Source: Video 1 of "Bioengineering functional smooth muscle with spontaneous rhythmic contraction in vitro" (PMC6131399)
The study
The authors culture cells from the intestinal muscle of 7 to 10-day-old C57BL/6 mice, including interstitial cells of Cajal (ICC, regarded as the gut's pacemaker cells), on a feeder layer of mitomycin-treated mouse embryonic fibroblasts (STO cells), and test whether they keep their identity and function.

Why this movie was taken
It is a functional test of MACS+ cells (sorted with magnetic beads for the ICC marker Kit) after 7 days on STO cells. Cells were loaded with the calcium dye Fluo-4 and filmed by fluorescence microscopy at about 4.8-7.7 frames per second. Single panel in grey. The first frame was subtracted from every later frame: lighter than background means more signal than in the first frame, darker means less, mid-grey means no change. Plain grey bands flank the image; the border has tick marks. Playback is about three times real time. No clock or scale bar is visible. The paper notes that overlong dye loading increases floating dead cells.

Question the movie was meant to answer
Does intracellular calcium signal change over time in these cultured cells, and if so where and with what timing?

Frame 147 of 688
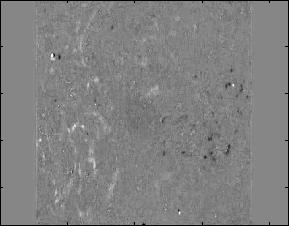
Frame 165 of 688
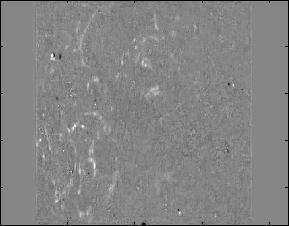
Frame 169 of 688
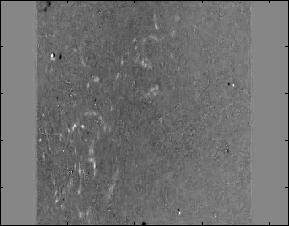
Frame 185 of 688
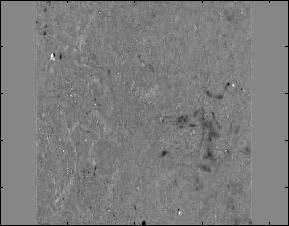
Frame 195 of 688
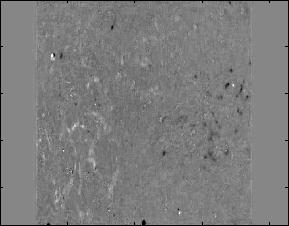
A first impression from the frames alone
A small follower cell shifts to firing on every second network cycle (2:1 response). Seen: in the contact sheets the middle compact spot is dark in the far-network cycles sampled at frames 79, 236-255, 314-321, 432-449, 549-569 and 667-687. It is absent in those sampled at 20, 138, 185-197, 373, 491-510 and 608. Early cycles are irregular, but the last six run absent, present, absent, present, absent, present. The neighbouring spot nearer the centre darkens in most early cycles and then also appears to skip the 608 cycle and return by 667. The middle spot stays dark longer than its neighbours: it is still dark at 567-569 and 687, when the network has mostly recovered. Established: a driven excitable cell whose recovery is long relative to the drive can respond 2:1. Inference: slow recovery or weak coupling makes this cell drop alternate beats, and a second cell may move from 1:1 toward skipping. The notes recorded skipping but not the alternation.

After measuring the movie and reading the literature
One gut-culture spot skips alternate network beats
In one movie of cultured mouse gut pacemaker cells, one of 32 flashing spots in the network region answers 7 of 12 network beats, and exactly every second one over the last six, but why it skips is untested.

The cause of the skipping cannot be tested here: there is one movie, no pacing and no cell identification. The tests I could run on cause were null. Neither the interval before a beat (p=0.93), nor the lead of the network's lower limb (p=1.0), nor the size of the network flash separates answered from failed beats.

What is seen is clear. A branching network flashes 12 times at intervals of 53-65 frames. Of 32 measurable spots in its region, 25 follow at least 11 of 12 beats. Two clearly skip. The left spot answers 10 of 12 and nearly fails in cycles 9 and 11. The middle spot answers 7 of 12 and, over the last six, fails and fires in strict turn. The first reader was right except at frame 138, where a small slow response is present. The spot does not move, so it is not debris, and its neighbours fire during its gaps. Dark means more calcium, according to Supplementary Fig. 7 and its code, against the video caption.

The middle spot's failures are all-or-none. Each of five failures is followed by a response, and the only two back-to-back responses are reduced. This suits a weakly driven cell that recovers slowly, which I hold at about 50%. Against it, calcium is at rest before every failure, cycle 7 fails after 65 frames while cycle 6 succeeds after 62, and the left spot fails in the same two late beats. Input near threshold with a lucky run is the main rival. An independent slow oscillator is not excluded: locking to the network is p=0.003 by one test but 0.037 by a circular-shift test.

The alternation itself is weak statistically. Shuffles give p=0.02-0.07, chosen after the fact from 32 spots, so it does not survive correction. An antiphase third spot that I first reported is withdrawn: its pattern changes with the region measured.

Other movies of the paper show contraction and cannot test this. The paper reports stable oscillation and plots one regular trace; Fig. 1 shows only staining and expression. The nearest paper, PMC4740389, models dropped waves at weak links in pacemaker networks. What is left as new is one spot in one culture doing so over six beats: a new case of a known kind, of modest interest.

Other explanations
1. Input near threshold or intermittent conduction failure, with the alternation a chance run (about 28%). For: irregular early cycles; left and middle spots share failures 9 and 11 (chance 0.15); p values are post hoc for 1 of 32 spots. Against: reduced back-to-back responses; network flash size is no smaller in failed cycles, although that does not measure the input reaching the spot.

2. Independent slow oscillator of about 120 frames (about 15%). For: the last three intervals are 117-123 frames; latency is loose; locking is only p=0.037 by circular shift. Against: earlier intervals of about 58, 104 and 67 frames; every onset is beside a network onset.

3. Drive from the left network (about 4%): its peak period is about 53 frames against 61 and its flashes do not line up with the middle spot in cycles 8 and 9.

4. Relay from the left spot alone (about 1%): the middle spot leads in cycles 5 and 8 and is silent in 1, 4 and 7 when the left fires fully.

5. Debris, focus, illumination or splicing (about 2%): fixed centroid, local background removed, 25 of 32 spots 1:1 through the same cycles. One control point shows a transient near frame 500 from a floating body.

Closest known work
NEAREST: PMC4740389 (opened, passages). Weakly coupled ICC oscillator model: lowering coupling at a point gives first a phase slip, then regular wave drops; units are refractory for half the cycle. Same: dropped beats at a weak link. Differs: model and organ scale.

PMC7494877 (opened, passages). Mouse small intestine: every few contraction waves terminate at a frequency step. Same: periodic drops. Differs: diameter maps, not single-cell calcium.

PMC7806270 (opened, passages). Colonic ICC in tissue: not all firing sites discharge each cycle, but ICC to muscle is 1:1. Same: intermittent small sites. Differs: no alternation described in the passages read.

PMC5775268 (opened, passages) and PMC11914552 (opened, passages): slow-wave block and irregular muscle-cell calcium; no per-cell alternation in the passages read.

Left as new: one spot in one culture that skips all-or-none and alternates for six cycles. 2:1 responses of driven excitable cells are established knowledge.

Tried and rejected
- Sub-threshold response in every cycle: none in the middle spot; the left spot's two failures do hold a dip of 8-10 levels.
- Leftover calcium as cause: absent.
- Network interval, lower-limb lead or network flash size as predictor of failure: none.
- Relay from left spot; drive by left network: rejected.
- Antiphase third spot near (228,146): my earlier reading, withdrawn because the pattern depends on the exact region.
- Lower-limb thin process as predictor: too near noise.
- Whole-field scan: many intermittent hits were dim or at the field edge and not credible.
- Matching Fig. 2f to a place in the movie: not achieved.

